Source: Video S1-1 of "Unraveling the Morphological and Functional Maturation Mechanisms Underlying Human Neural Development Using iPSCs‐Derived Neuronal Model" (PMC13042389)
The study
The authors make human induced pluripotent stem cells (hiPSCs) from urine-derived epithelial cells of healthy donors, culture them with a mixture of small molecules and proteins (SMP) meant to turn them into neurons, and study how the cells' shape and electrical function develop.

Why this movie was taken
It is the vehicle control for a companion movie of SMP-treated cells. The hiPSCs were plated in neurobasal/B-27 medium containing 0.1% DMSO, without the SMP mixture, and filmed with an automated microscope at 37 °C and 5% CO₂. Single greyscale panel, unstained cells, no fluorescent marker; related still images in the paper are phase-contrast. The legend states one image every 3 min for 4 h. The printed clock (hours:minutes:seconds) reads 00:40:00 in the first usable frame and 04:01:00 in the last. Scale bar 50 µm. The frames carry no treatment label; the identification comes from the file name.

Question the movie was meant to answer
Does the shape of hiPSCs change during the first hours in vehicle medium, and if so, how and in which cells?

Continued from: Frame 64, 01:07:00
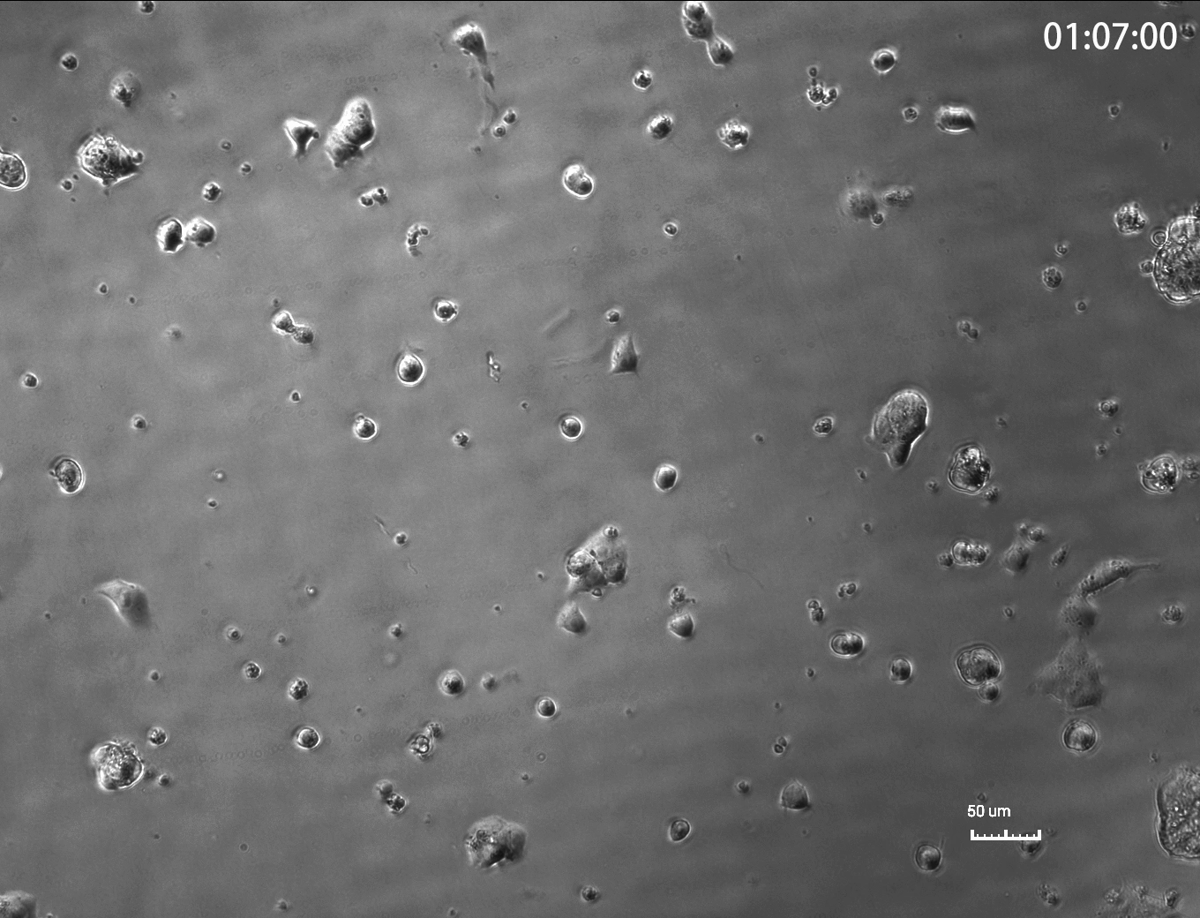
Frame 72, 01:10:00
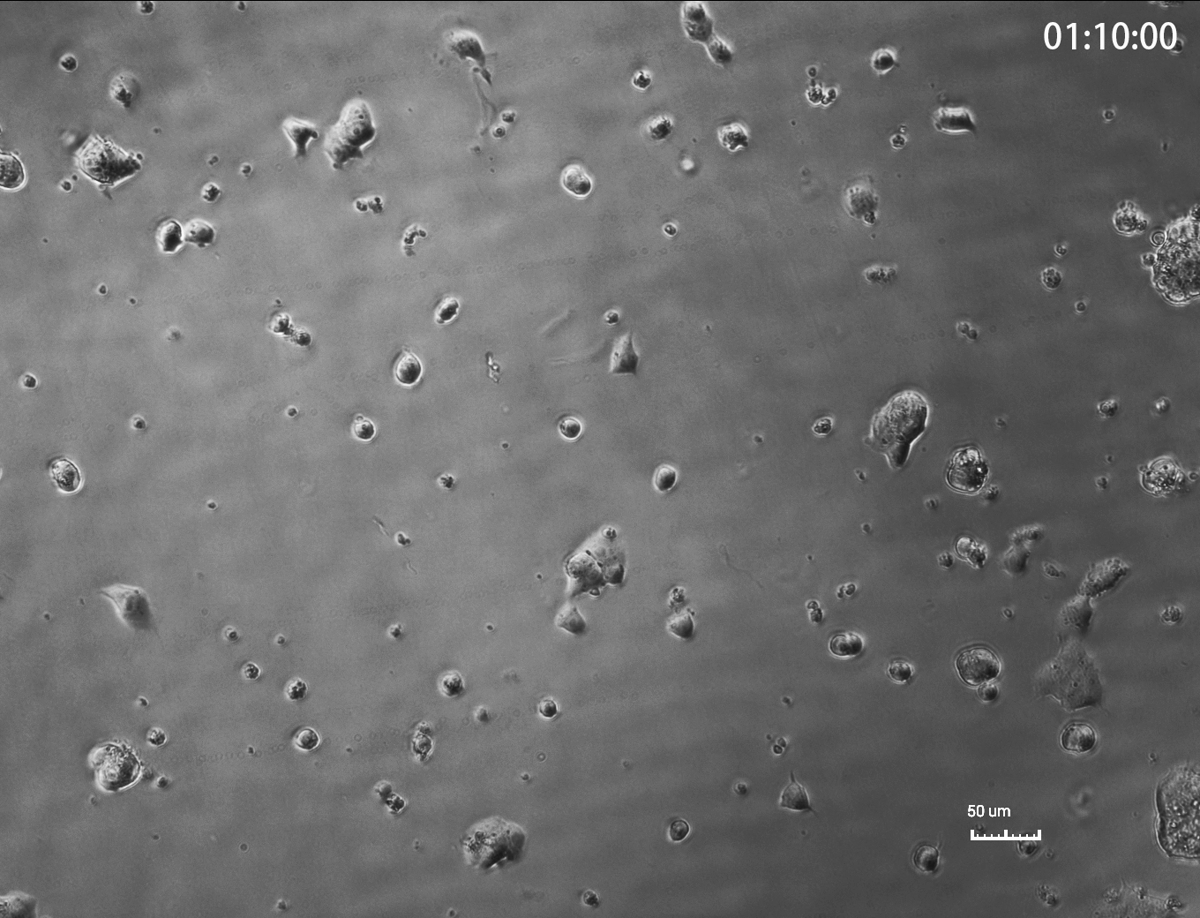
Cells that grip the substrate keep reshaping through both contraction and spreading, so polarity is still reversible. The right-edge spindle pulls in its remaining tip, by about 20 µm, and its body becomes a short, thick oval. Loss of a distal adhesion followed by actomyosin recoil fits this best. The flat cell below it shows a more angular margin, consistent with anchored corners, though sharper focus may contribute.

The cell near the top edge widens and tilts as its process kinks and begins to shorten. The strand underneath stays where it was, so the two are separate structures: a protrusion the cell is now withdrawing and an older strand fixed to the substrate. A triangular cell near the bottom sharpens its basal corners, and the central cluster's lower cell now seems joined to the sheet by a thin bridge, perhaps a spreading contact.

Rounded cells change too: the left oval cell loses its knob, fitting bleb retraction or rolling. The dumbbell becomes rough and granular, suggesting blebbing or damage; its fate is open. The central streak does not lengthen.

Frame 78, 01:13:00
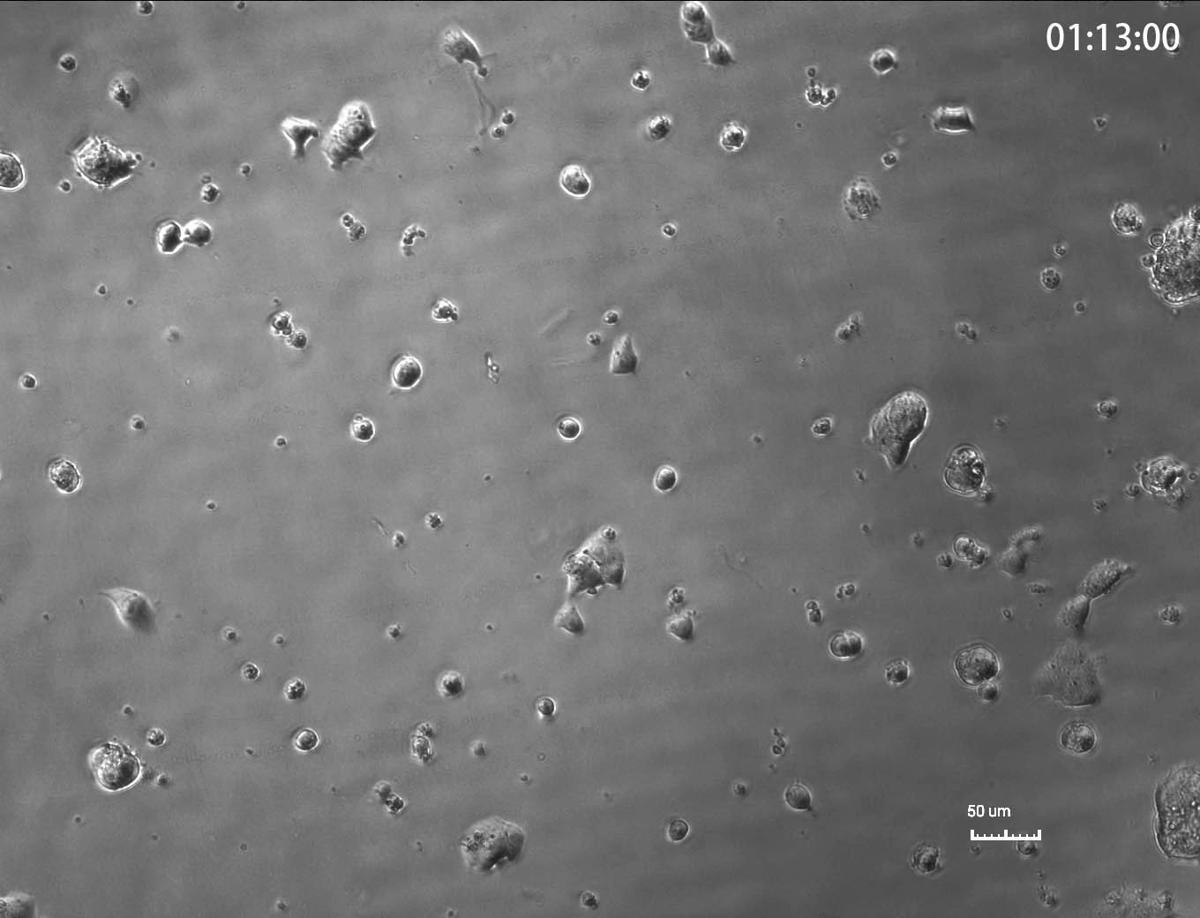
The culture's weakly anchored cells are still losing attachments as fast as they make them. Near the bottom, the triangular cell that had sharpened its basal corners is now rounded with only one short point, probably because a corner adhesion released and cortical actomyosin drew the margin in. The isolated teardrop cell left of centre swaps its upper fringe for a faint one on its lower side, so the earlier protrusion was transient, or the cell has turned.

Firmer attachment gives other cells shape under tension. The bright cell toward the upper right pulls into a spool with concave sides between pointed corners, and the flat cell near the right edge spreads into a broader fan, its apex separating from the cell above.

Two smooth oval cells on the left turn knobbly, fitting blebbing or rolling. Loose fragments move about 30-45 µm, too far for crawling. The central streak gains no length, so nothing yet resembles neurite outgrowth.

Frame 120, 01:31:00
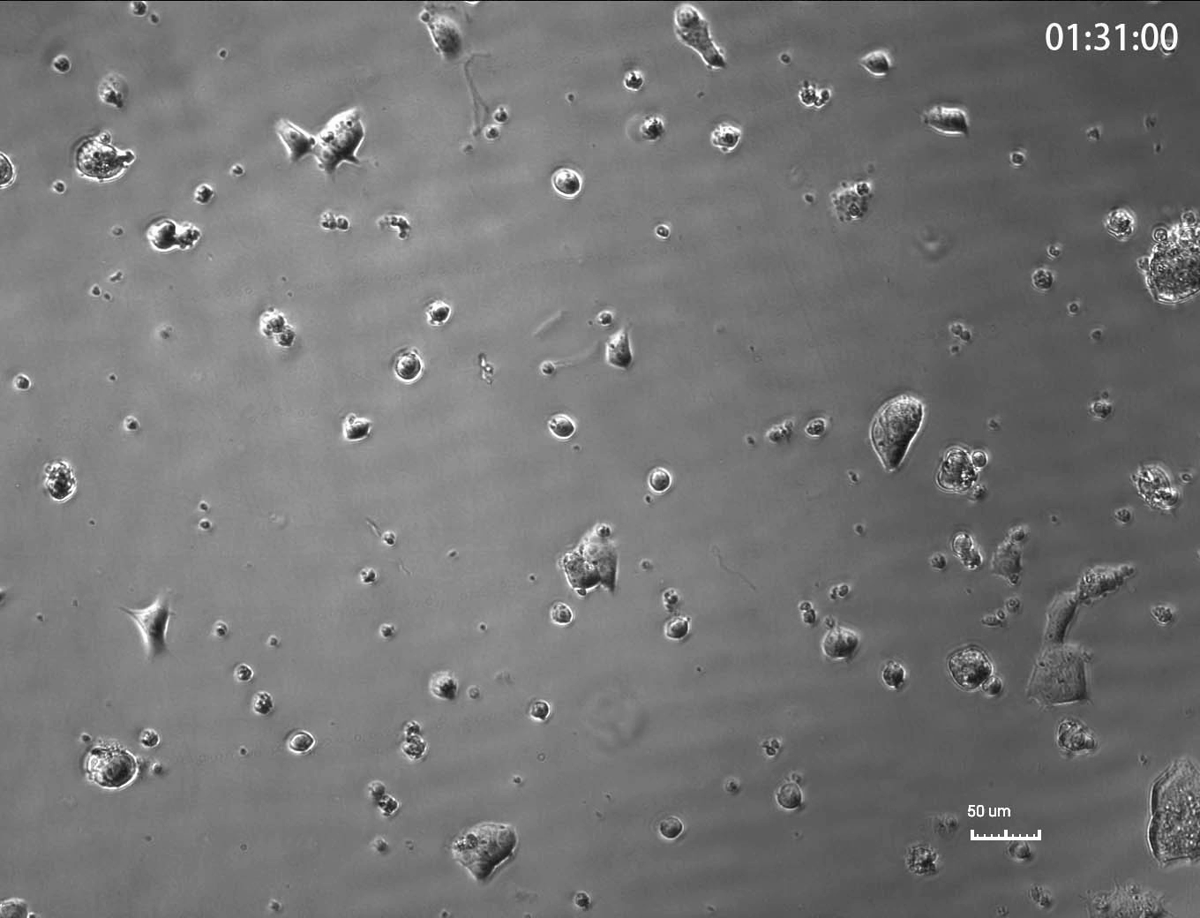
Firm attachment now lets cells move, stretch and join neighbours, while weakly held cells still round up. Near the top edge, the cell draws its process in to a bead-tipped stub and by about 01:22 stands clear of the strand. The strand keeps its course after contact ends, except that its upper end now bends into a hook, perhaps material the cell pulled or left. So the process was a temporary protrusion along a pre-existing strand. A second cell reaches this one from beyond the edge from about 01:25.

The hazy cell at lower left sharpens from a teardrop into a three-pointed star with concave sides as it moves, as expected when actomyosin pulls between a few adhesions. At upper left, the triangular cell and the bright cluster close their gap and form a bridge, while the cluster plants pointed feet. Near the right edge, the flat cell squares off and rejoins the stretched cells above. Cadherin could stabilise both contacts. The colony at the lower-right corner also flattens, its bumpy outline giving way to a smooth edge.

By contrast, the central cluster's lower cell loses its bridge and rounds up, so that contact was temporary. The dumbbell's granular half turns knobblier, favouring blebbing or damage. The central streak looks clearer, with a bead at its far end, probably a lodged particle; it shows no convincing lengthening.

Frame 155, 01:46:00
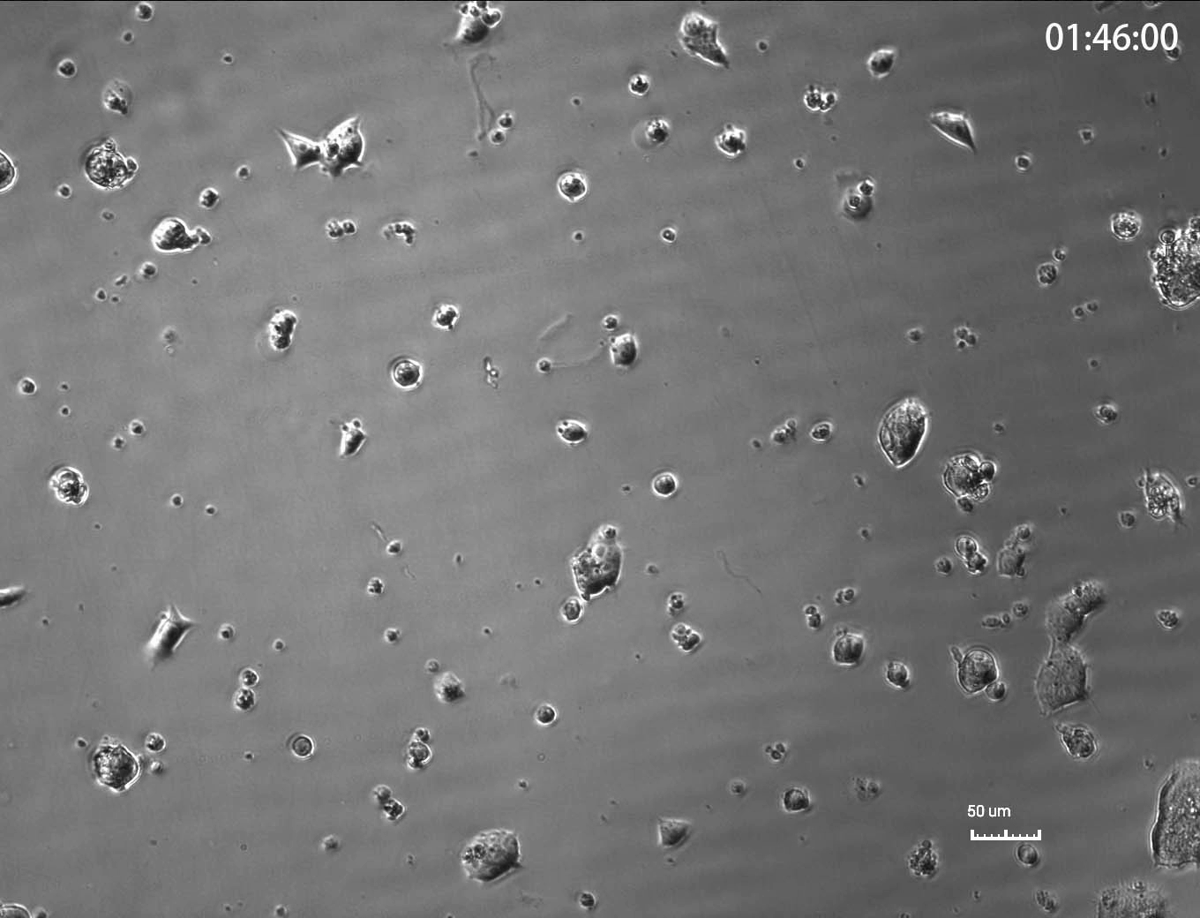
Single-cell shapes are still fluid, as some cells gain anchorage while others give it up. Below centre, a smooth round cell turns angular within the last 6-9 minutes, probably as new integrin contacts let actin push out its edge; so settled, rounded cells can still attach late. Toward the upper right, the spool-shaped cell gives up its concave form and tapers to one sharp point, exchanging several anchors for a clear axis.

Other cells contract. The star at lower left shortens and thickens into a column with two pointed corners, and the central cluster narrows until its base again meets the small cell it lost earlier. Near the right edge, the stretched cell shortens and the flat cell rounds its corners, yet a narrow neck still joins them. The upper-left pair also keeps its bridge and feet, so both contacts have lasted 15 minutes, consistent with cadherin.

Near the top edge, the cell moves to the field margin in contact with the newcomer, while the strand it had followed stays fixed to the substrate. The central cell rounds up while its streak gains no clear length: still no neurite outgrowth.

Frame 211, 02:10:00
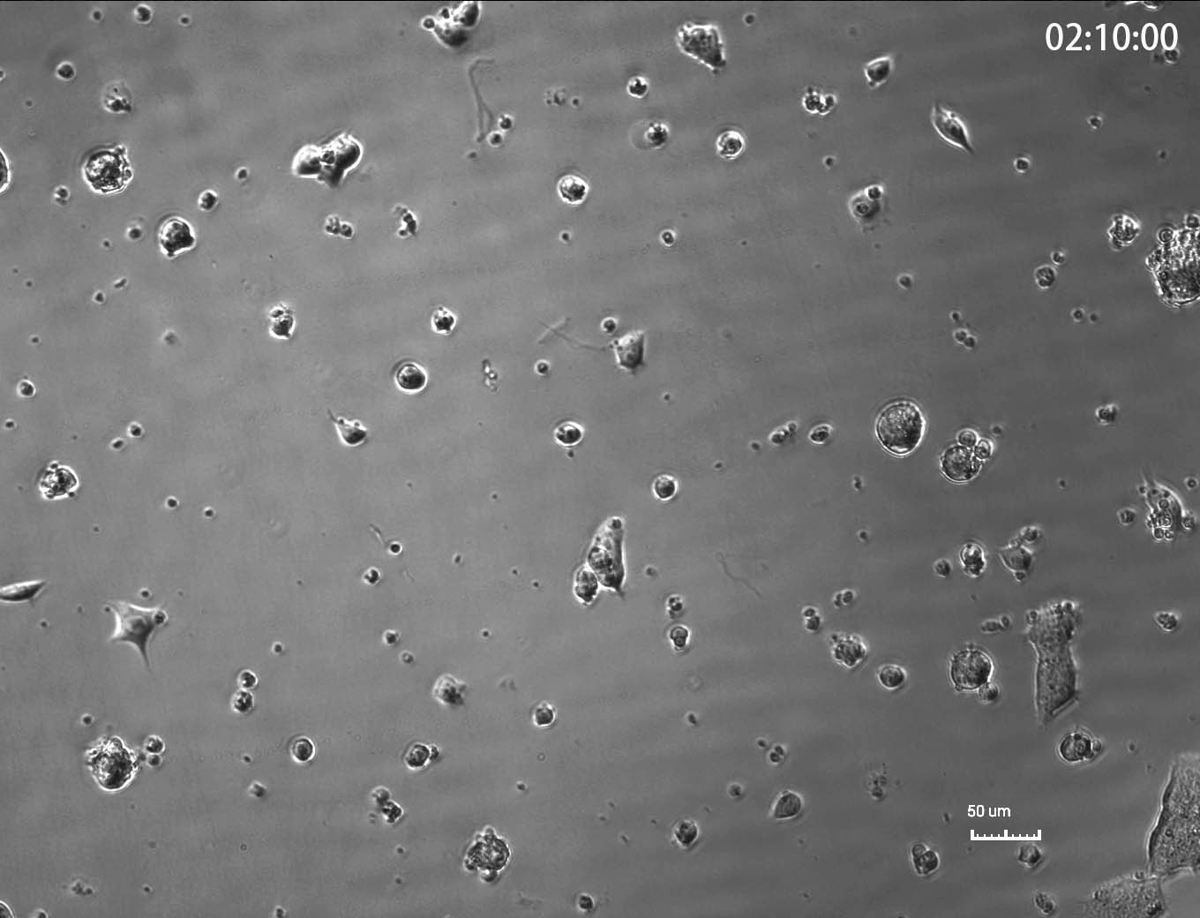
Substrate grip and cell-cell contact are changing independently in this culture. The column-shaped cell at lower left puts out fine spikes by 01:52, fans out over the next ten minutes, and by 02:10 is a flat four-pointed star. This fits actin-driven protrusion making new adhesions, with tension curving the edges between them. The same cell has now contracted and re-spread, so its shape is reversible.

Contacts between groups multiply. The lower-right corner colony meets a flat, spiky-edged cell group at the bottom margin from about 02:04 and begins to join it. The central cluster takes in its small lower cell over the same period, and near the right edge the flat pair's neck broadens until the two form one band. The upper-left pair loses most of its pointed feet between 02:04 and 02:10, yet stays joined. A junction outlasting the feet strengthens the cadherin idea. The large teardrop right of centre rounds into a smooth ball late, while the bottom cluster turns knobbly, probably blebbing.

The central cell regains corners, and between 01:58 and 02:04 its streak comes off the bead and swings to a new angle at about the same length, just over 50 µm. That favours a flexible strand, such as a retraction fibre, over a growing neurite.

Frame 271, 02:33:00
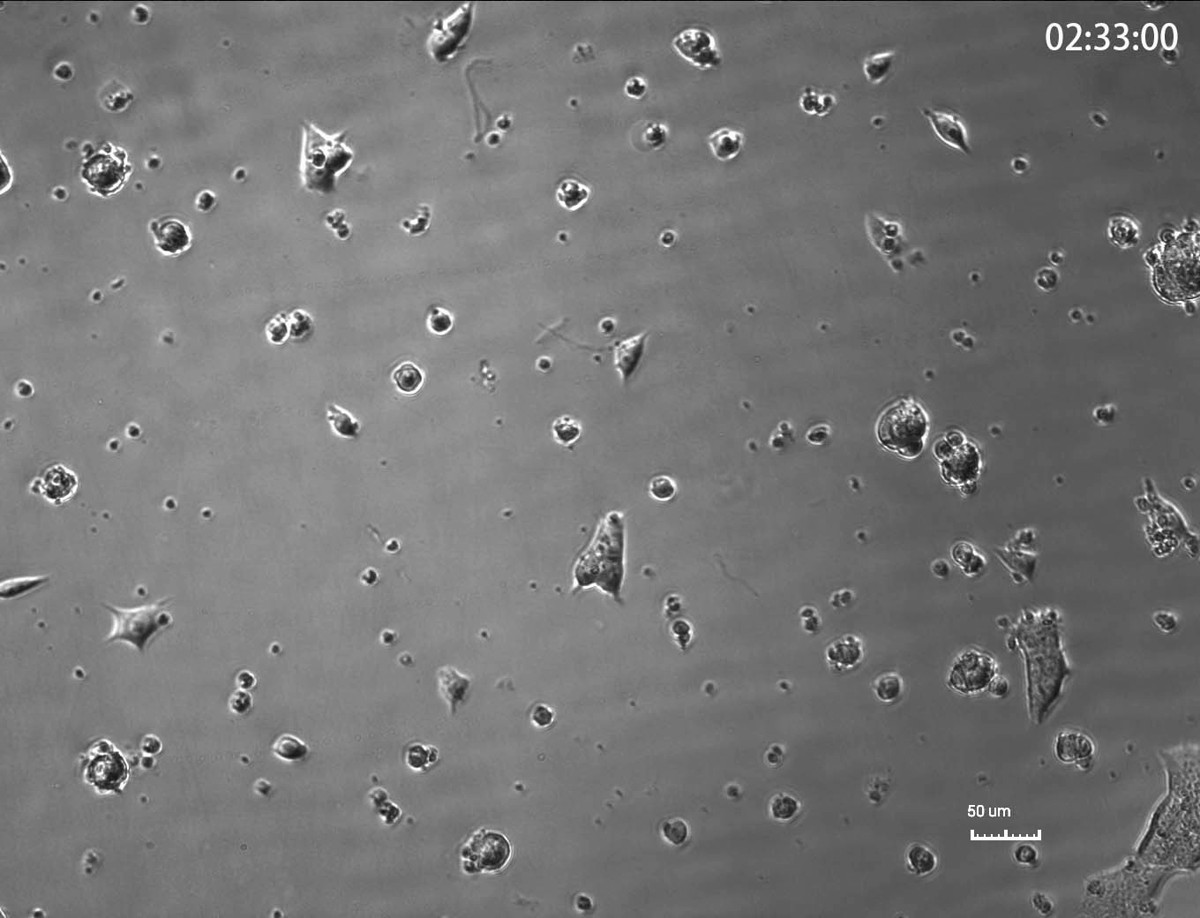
Cells in contact are spreading again without losing their neighbours, so rounding up in this culture is often a reversible pause. The upper-left pair, smooth and lobed at 02:10, puts out spikes by about 02:22 and then flattens into a four-cornered shape as tension curves its edges. The central cluster's rounded lower cell merges into the sheet over the same period, leaving a broad base with two pointed feet. The lower-right corner colony and the flat group it touched now form one thin sheet that keeps advancing over open substrate, as epithelial pluripotent colonies do. Integrin anchorage probably returned while cadherin kept these groups together.

Several single cells also polarise: the central cell sharpens into a triangle, mostly after 02:25, a round cell at lower left becomes oval, and the once knobbly cell toward the upper right flattens and starts to crawl. Others give up shape, as the lower-left star loses much of its lower spike and the right-side band narrows.

The bottom cluster regains a smoother outline, favouring reversible blebbing over death, whereas the large smooth ball right of centre turns lobed. The dumbbell's halves keep reorienting, as tethered bodies might. The central streak does not lengthen, so spreading here still occurs without neurite growth.

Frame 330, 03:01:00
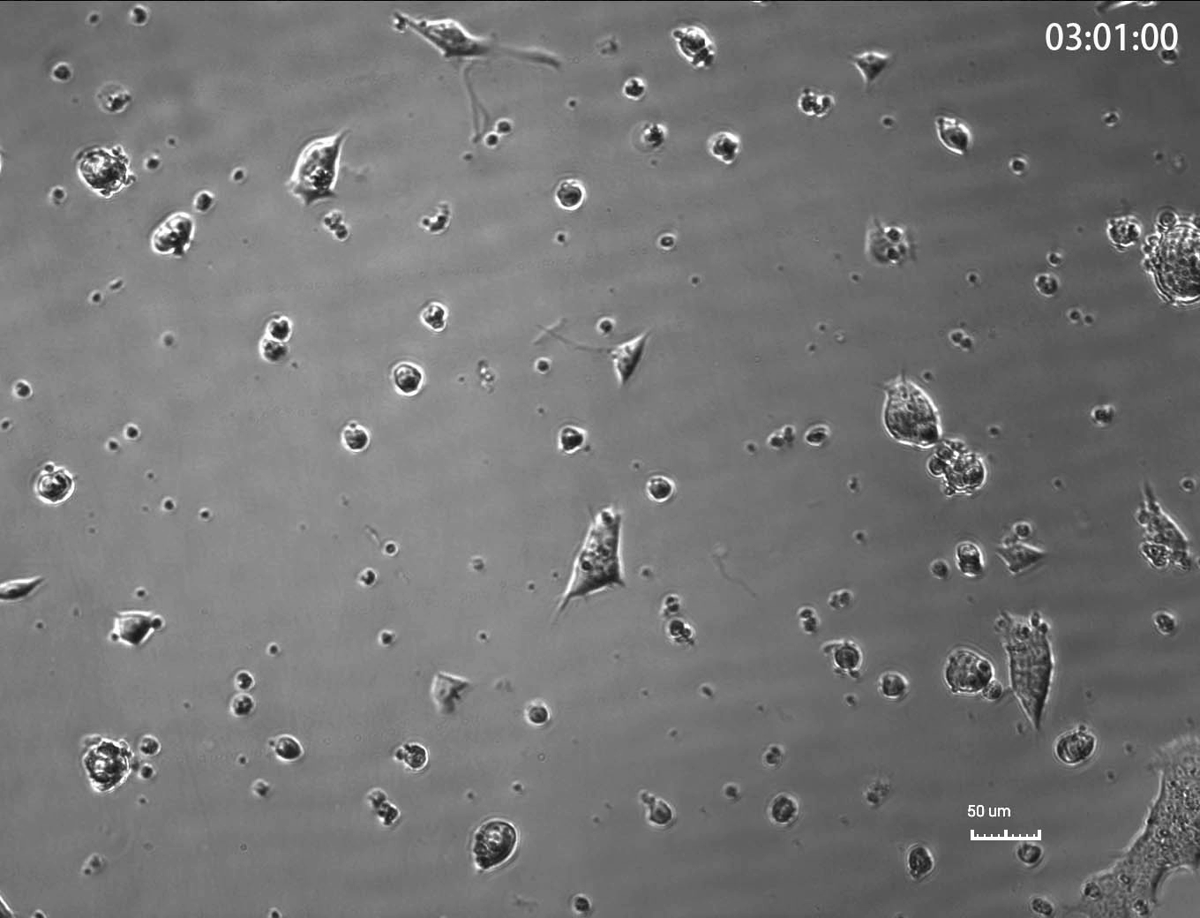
Anchored cells are now extending long polarised processes even without the SMP mixture. Near the top edge, one of the two cells in contact there spreads thin veils from about 02:43 and becomes a two-ended spindle. Its right-hand process is about 50 µm long by 03:01; the tip advances roughly 20 µm in one three-minute step after 02:55, then slows. Chick growth cones average about 1.5 µm/min in forward steps [PMC3520951], so this burst is faster and better fits actin-driven protrusion. Pluripotent cells in ordinary culture also extend appendages as they migrate toward colonies [PMC4585647], so length alone cannot identify a neuron. The central cluster likewise draws one basal foot into a long point from 02:52.

Groups are also consolidating. The lobed ball right of centre becomes a smooth, egg-shaped body with spikes at one end, fitting cadherin-mediated compaction plus new adhesion; the bottom cluster also smooths, and the upper-left pair draws into one tapered body. The corner sheet keeps spreading.

Polarity remains reversible: the lower-left star contracts into a block after 02:55, and the crawling cell toward the upper right turns its long axis, then becomes rounded and fringed. A small round cell left of centre, smooth at 02:55, is suddenly two-lobed and blebbing, which could be early division or blebbing alone. The central streak is unchanged.

